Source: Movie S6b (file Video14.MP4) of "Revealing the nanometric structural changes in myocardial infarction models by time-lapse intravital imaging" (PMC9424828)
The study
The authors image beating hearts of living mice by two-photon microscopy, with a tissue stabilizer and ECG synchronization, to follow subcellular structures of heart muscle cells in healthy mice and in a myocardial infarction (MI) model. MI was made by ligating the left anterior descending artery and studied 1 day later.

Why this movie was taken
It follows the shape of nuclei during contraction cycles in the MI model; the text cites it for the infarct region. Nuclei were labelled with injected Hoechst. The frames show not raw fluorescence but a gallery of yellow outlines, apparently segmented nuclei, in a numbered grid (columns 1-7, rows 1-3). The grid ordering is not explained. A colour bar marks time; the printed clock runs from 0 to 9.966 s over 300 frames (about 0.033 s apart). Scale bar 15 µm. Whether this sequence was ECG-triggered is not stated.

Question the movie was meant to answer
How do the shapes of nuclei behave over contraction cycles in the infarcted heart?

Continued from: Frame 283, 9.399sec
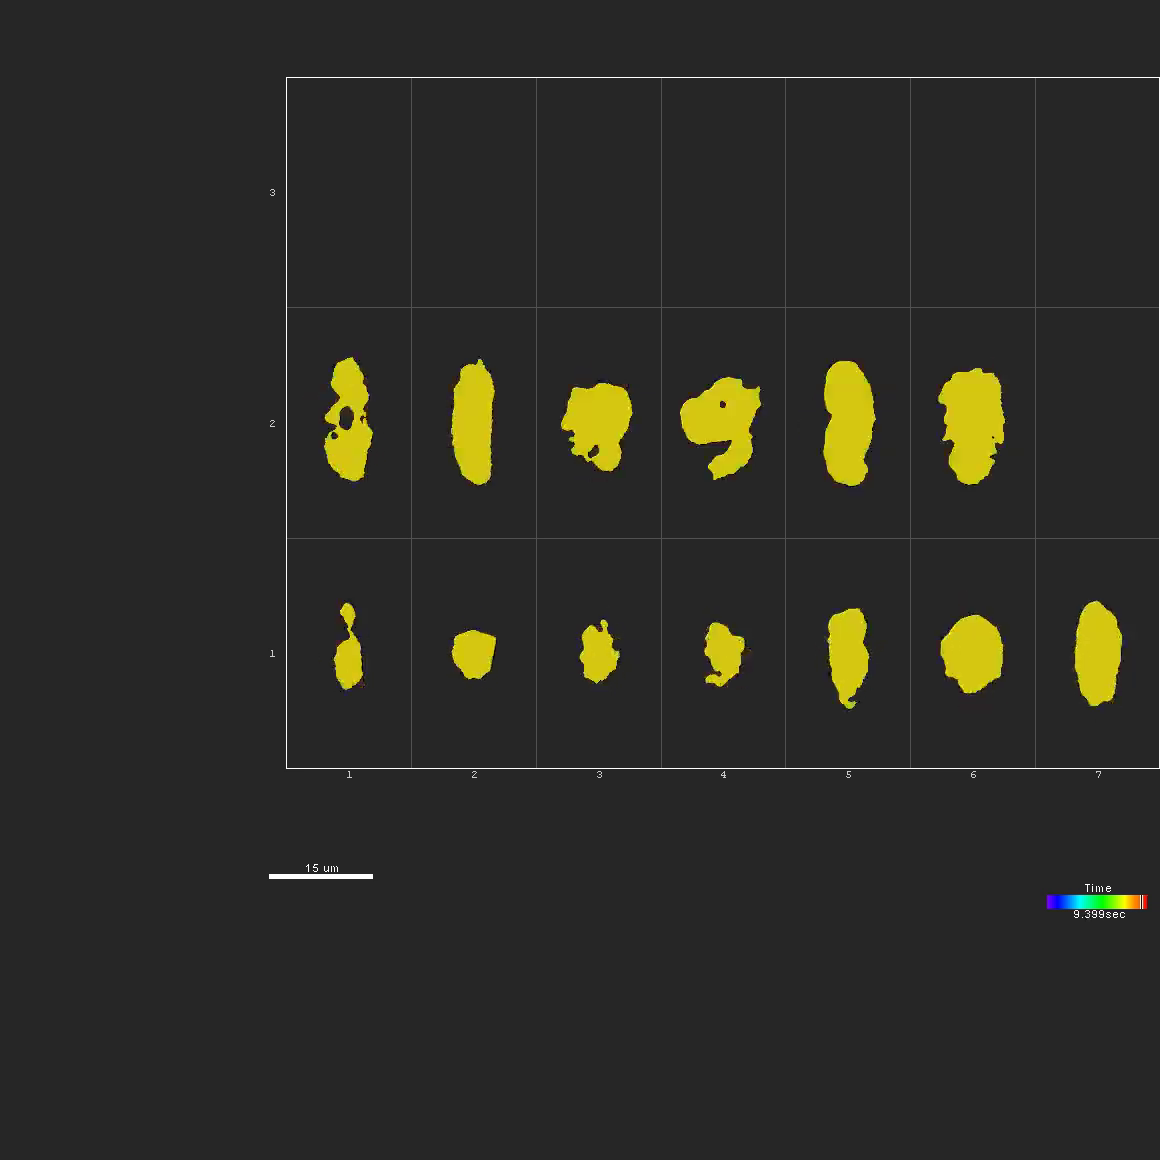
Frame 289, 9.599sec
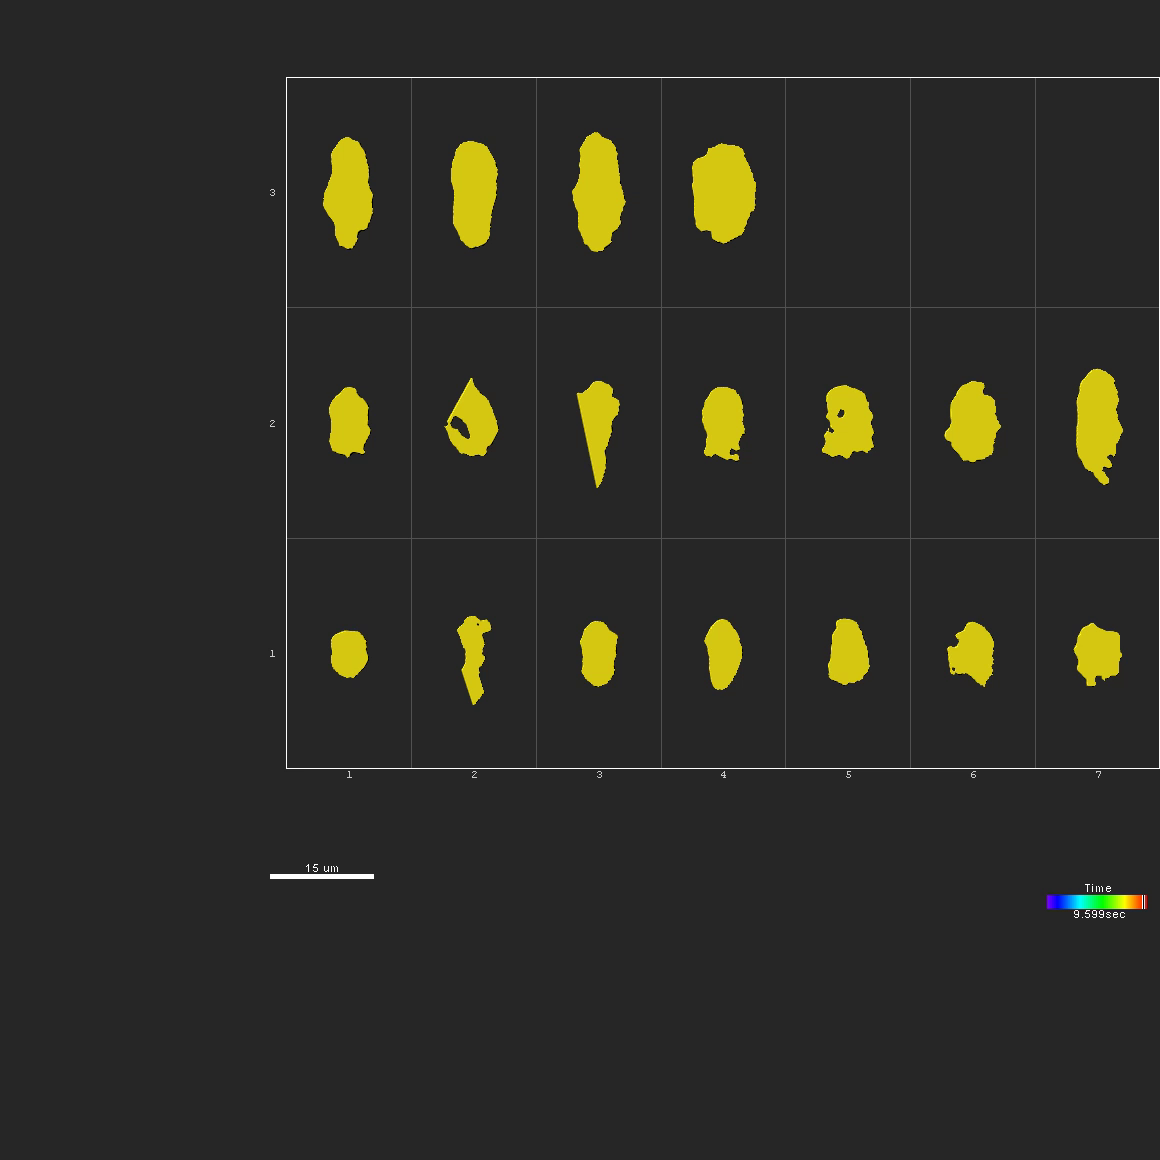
The infarcted wall probably stays quiet for most of this interval, then shifts within one frame step. Detected nuclei hold at 13–14 for about 0.17 s, much of a typical mouse beat, then jump to 18, the most noted so far. Cells cannot arrive that fast. Tissue has probably moved sideways or into better focus, and at least two nuclei now have straight sides, as if cut by the field edge.

Before the shift, a rounded nucleus about 9 by 9–11 µm recurs over four successive frames. If it is one nucleus, it shows no clear squeezing or recoil over roughly 0.1 s. A lobed profile near 23 µm disappears at the jump, so separation of a merged pair could add to the count. The new small profiles are probably additional or truncated nuclei rather than shrunken ones, because a 14 by 9 µm oval and rods 15–17 µm long coexist with them.

The hooked outline is not clearly retained, which keeps touching nuclei a tentative explanation.

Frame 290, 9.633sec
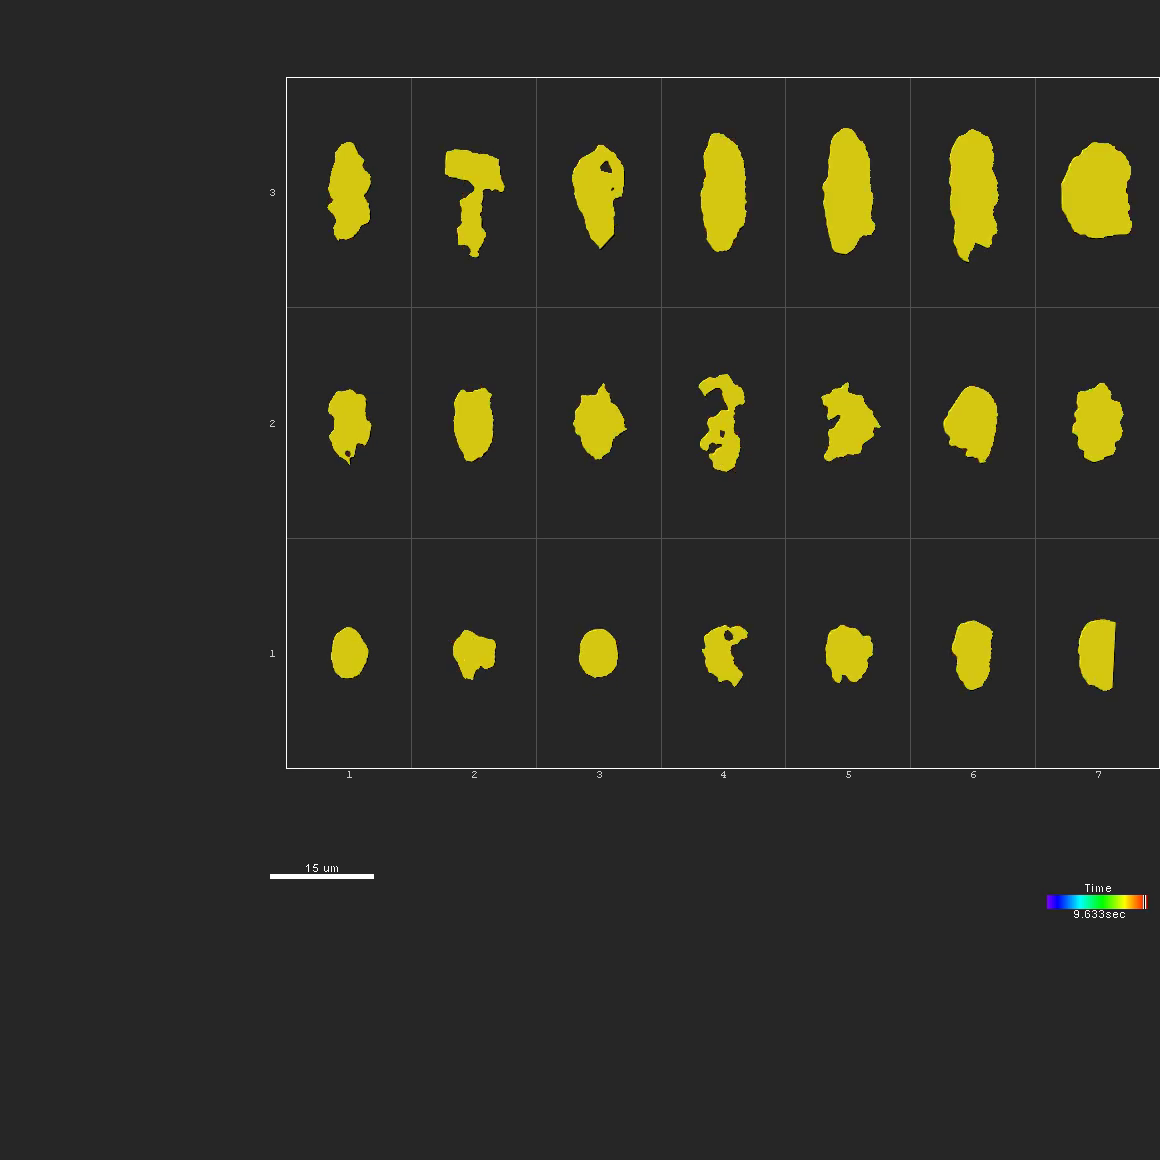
The infarcted wall probably keeps moving after the jump at 9.6 s, carrying more nuclei into the optical section or into better focus. Detected nuclei rise from 18 to 21 within about 0.03 s, the most noted so far, and since the gallery is now full, more may be present. The nuclei cut straight by the field edge have changed, which suits sideways movement. No merged pair is left in the previous frame to supply the increase by splitting.

Three rods now measure about 17–19 by 7 µm, against 15–17 µm before, yet they are no thinner, so stretch at constant volume is a poor explanation. A new level through the nuclei, or different nuclei, fits better. Smooth, round profiles about 7 by 5 µm could be leukocytes, cross-cut capillary nuclei or tips of myocyte nuclei.

T-shaped, hooked and notched outlines appear too abruptly for chromatin breakdown, and are probably touching or patchily stained nuclei brought into view.

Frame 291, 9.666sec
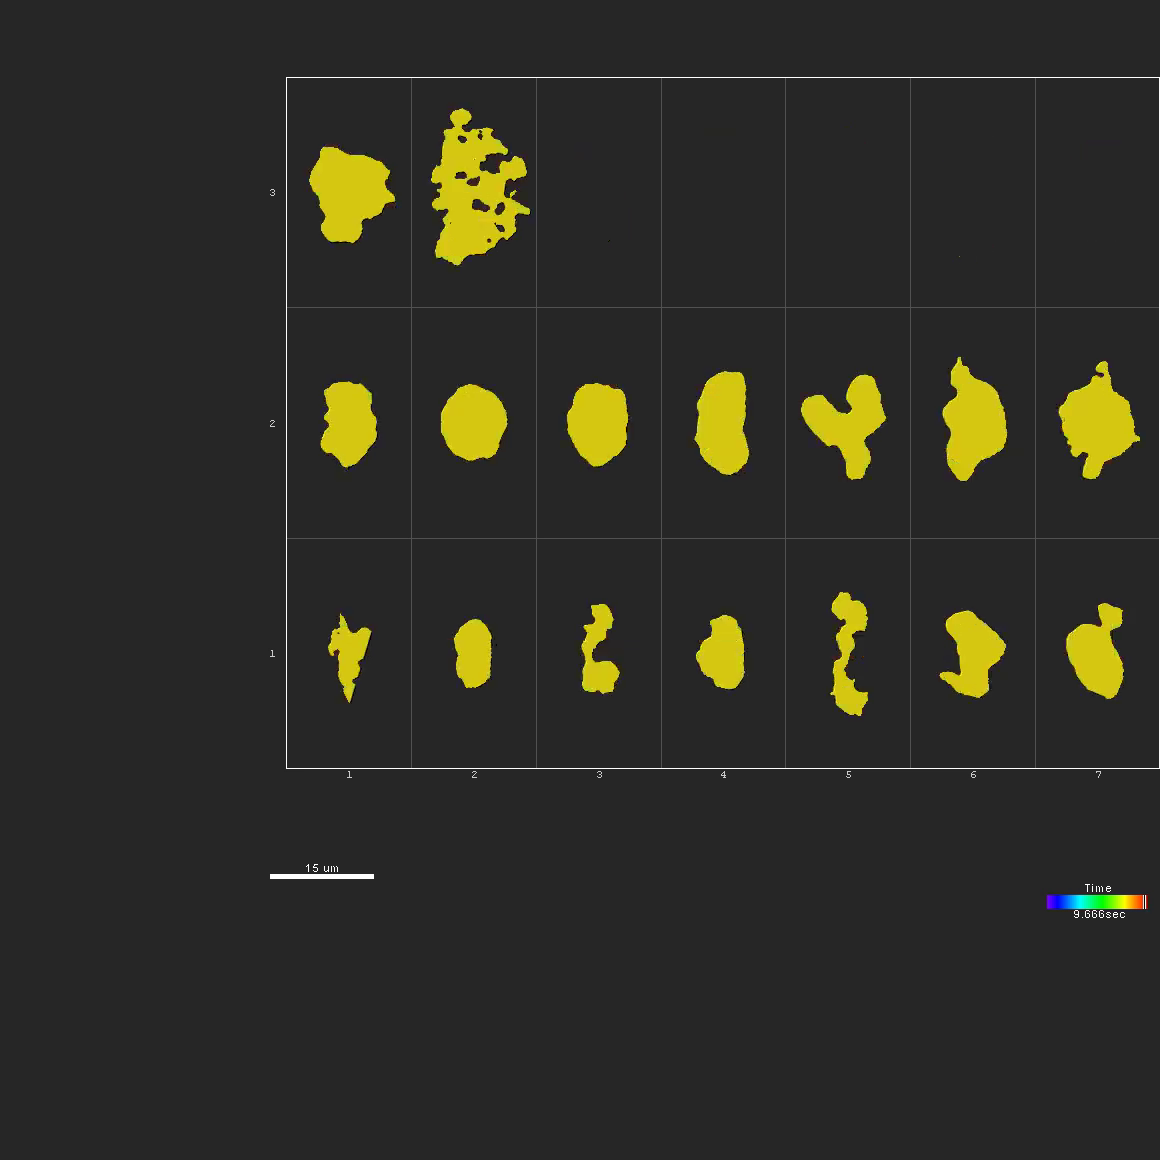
The infarcted wall is jerked again, probably by a heartbeat, and the nuclei in the optical section look abruptly different. Detections fall from 21 to 16 within about 0.03 s, and all three rods 17–19 µm long are gone; the longest smooth nucleus is now about 15 by 8 µm. A perforated profile about 23 by 14 µm appears, like those seen for single frames at 8.37 and 8.70 s. Its return within a frame of a whole number of 0.167 s beats suggests that the same crowded place in the wall is swept into the section at one phase of the beat. It is too large for one typical nucleus, and probably joins several nuclei or patches of diffuse signal.

A rounder nucleus, about 10 by 11 µm, could hold the volume of one of the lost rods squeezed along the fibre. That would require roughly 40% shortening in one frame step, far beyond the 7% that nuclei shorten in isolated beating myocytes (PMC12611788), so a different nucleus or cutting plane is likelier. A three-lobed profile, about 15 µm long, looks too big for a neutrophil nucleus; touching nuclei fit better.

Sixteen detections also occurred during calmer moments, so counts alone do not show whether the wall is moving.

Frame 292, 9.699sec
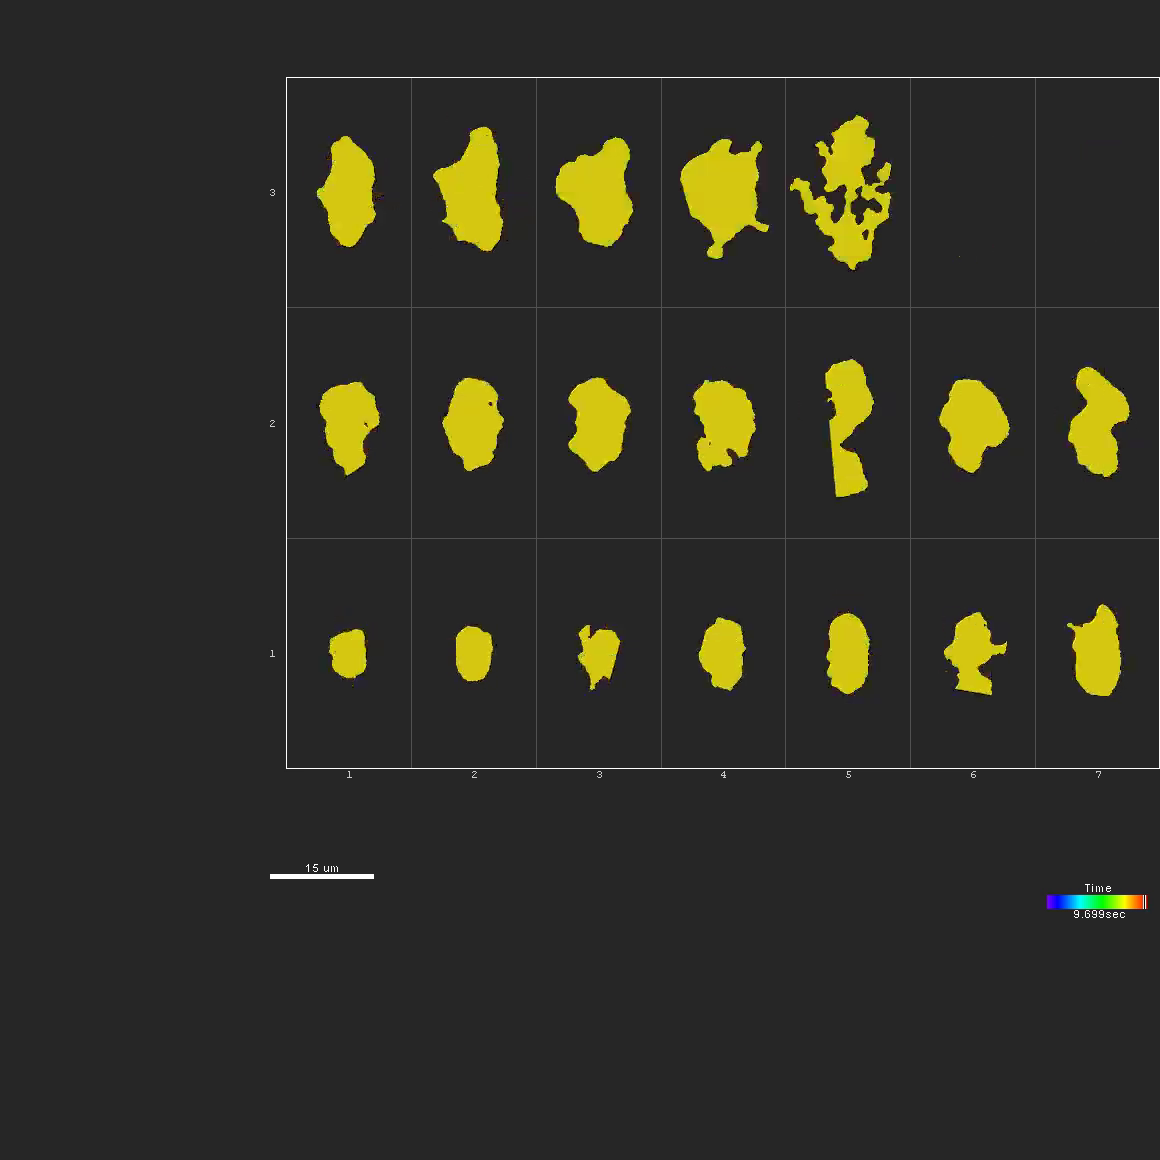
The infarcted wall is probably still in the moving phase of the same beat, carrying some structures along while others change. Detected nuclei rise from 16 to 19 in about 0.03 s, and three profiles now have straight sides, as if the field edge cut them, which suits sideways drift.

The perforated profile keeps its size, about 22 by 15 µm, while its holes and branches rearrange. It now lasts two frames, and this frame falls 1.0 s, or six 0.167 s beats, after the mass at 8.70 s. Crowded nuclei or diffuse dye at one depth of the damaged tissue, exposed when the beat displaces the wall, are therefore likely, with detection redrawing the interior. A broad body with thin projections, about 17 µm long, also seems to persist, so the set of nuclei has not been wholly replaced.

The smooth, rounded nucleus of the last frame is gone, and an oval about 8–9 by 13 µm is present. The two could be one nucleus recoiling. However, many borders became bumpy together, favouring motion or a changed focal level over simultaneous changes in nuclear shape.

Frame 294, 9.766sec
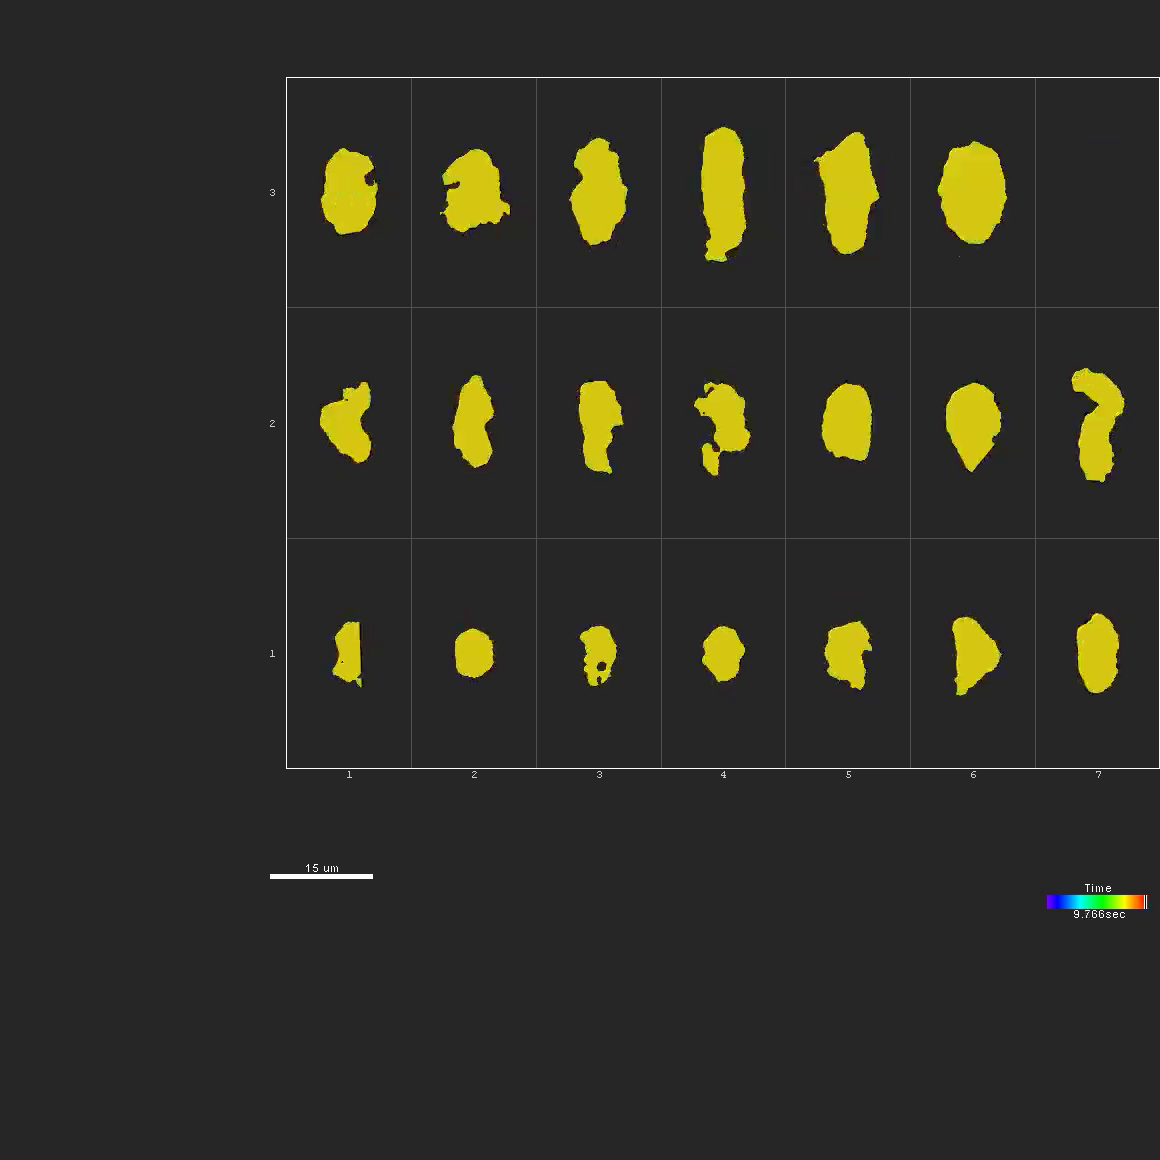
The infarcted wall probably swings back to the level it held before 9.66 s, as the beat that displaced it passes. Within one frame step of about 0.03 s, two rods about 18–20 by 7 µm reappear, resembling those lost at 9.66 s, and a broad, smooth oval about 15 by 10 µm joins them. Similar profiles are still present now, including a rod with a small nub at one end. The rods were absent for only two frames, so the displacement was brief and reversible. Its roughly 0.1 s span fits part of one 0.167 s beat, and it resembles the shorter excursions at 8.37 and 8.70 s.

If the nubbed rod is one nucleus, its length barely changes between the last two frames, so no clear squeezing or recoil is seen.

The perforated mass vanished in the same step that restored the rods. Nuclei crowded at another depth, or smeared together by motion, therefore explain it better than a change inside one nucleus. Detections stay near 20, above the 10–16 usual before 9.6 s, with some nuclei still cut straight, so the wall has not returned fully to its earlier position.

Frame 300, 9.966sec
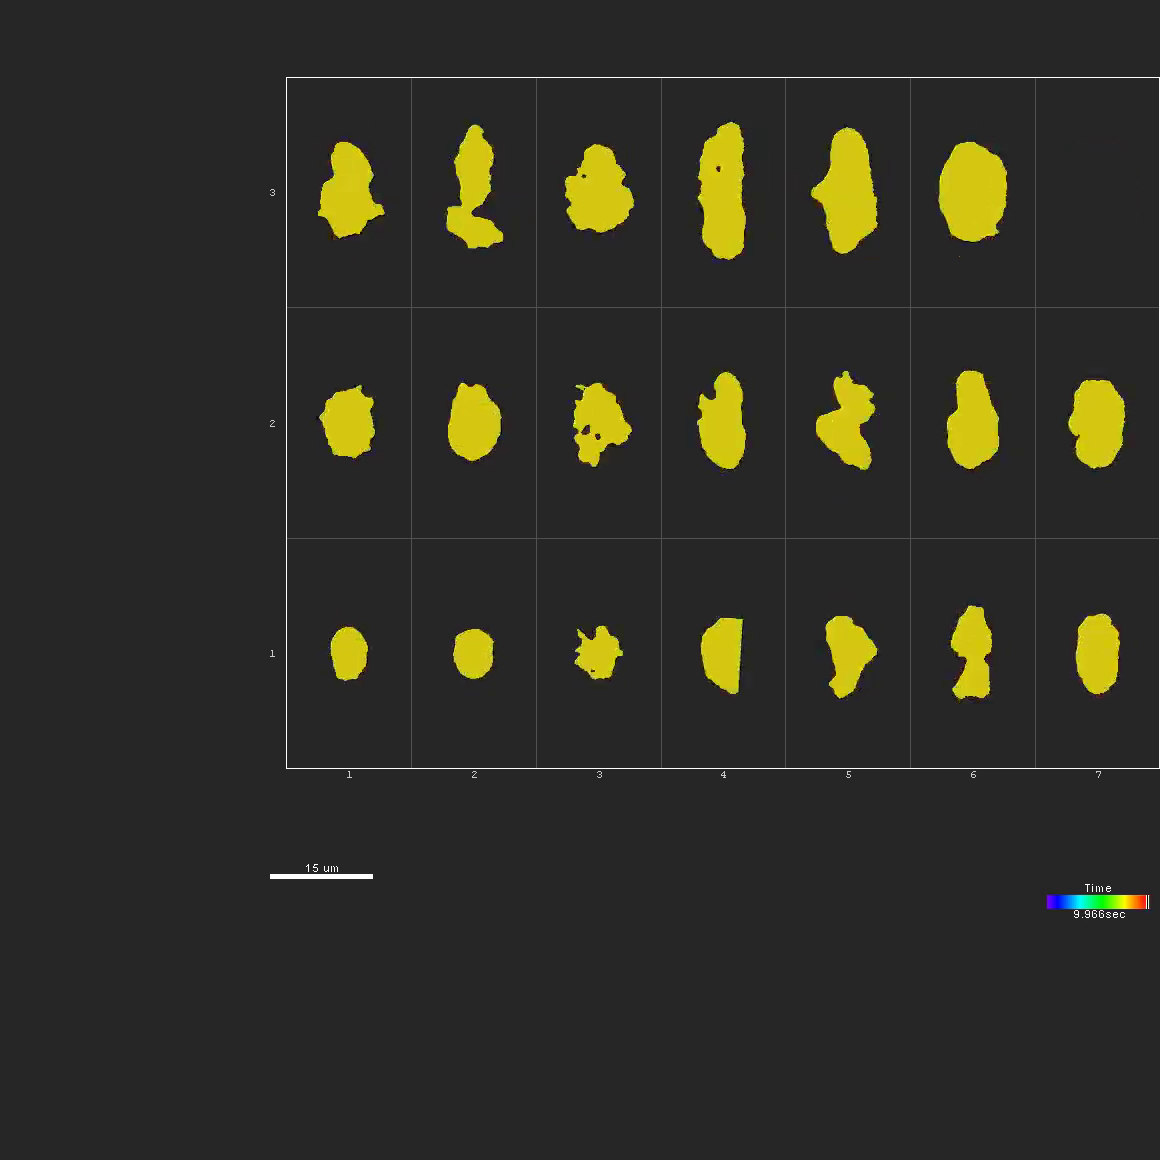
The infarcted wall probably comes to rest at its new level, holding much the same nuclei in the optical section. Detections stay at 20–21 in every frame. A broad oval, about 10 by 14–15 µm, and a rod, about 19–20 by 6–7 µm, persist throughout. If each is one nucleus, neither rounds nor lengthens clearly over 0.2 s, slightly more than one of the 0.167 s beats seen earlier. No perforated mass or very long profile appears when the next beat would be due, so not every beat displaces this tissue visibly. This suits muscle that barely shortens.

A slender body with a crossbar also recurs as T-, L- or hook-shaped outlines, strengthening the case for two touching nuclei. Holes and fringes flicker without progressive breakdown.

Across the movie, two rhythms stand out. In the first 4 s, nuclei went from slender to short and broad, then briefly very long, about every 0.5 s, probably with ventilation. Later, brief lengthening recurred at multiples of about 0.167 s, probably with the heartbeat. Wall displacement explains the extreme shapes better than nuclear strain does, and lasting differences between nuclei explain most of the rest. Because individual nuclei cannot be followed, smaller real strains remain unresolved.

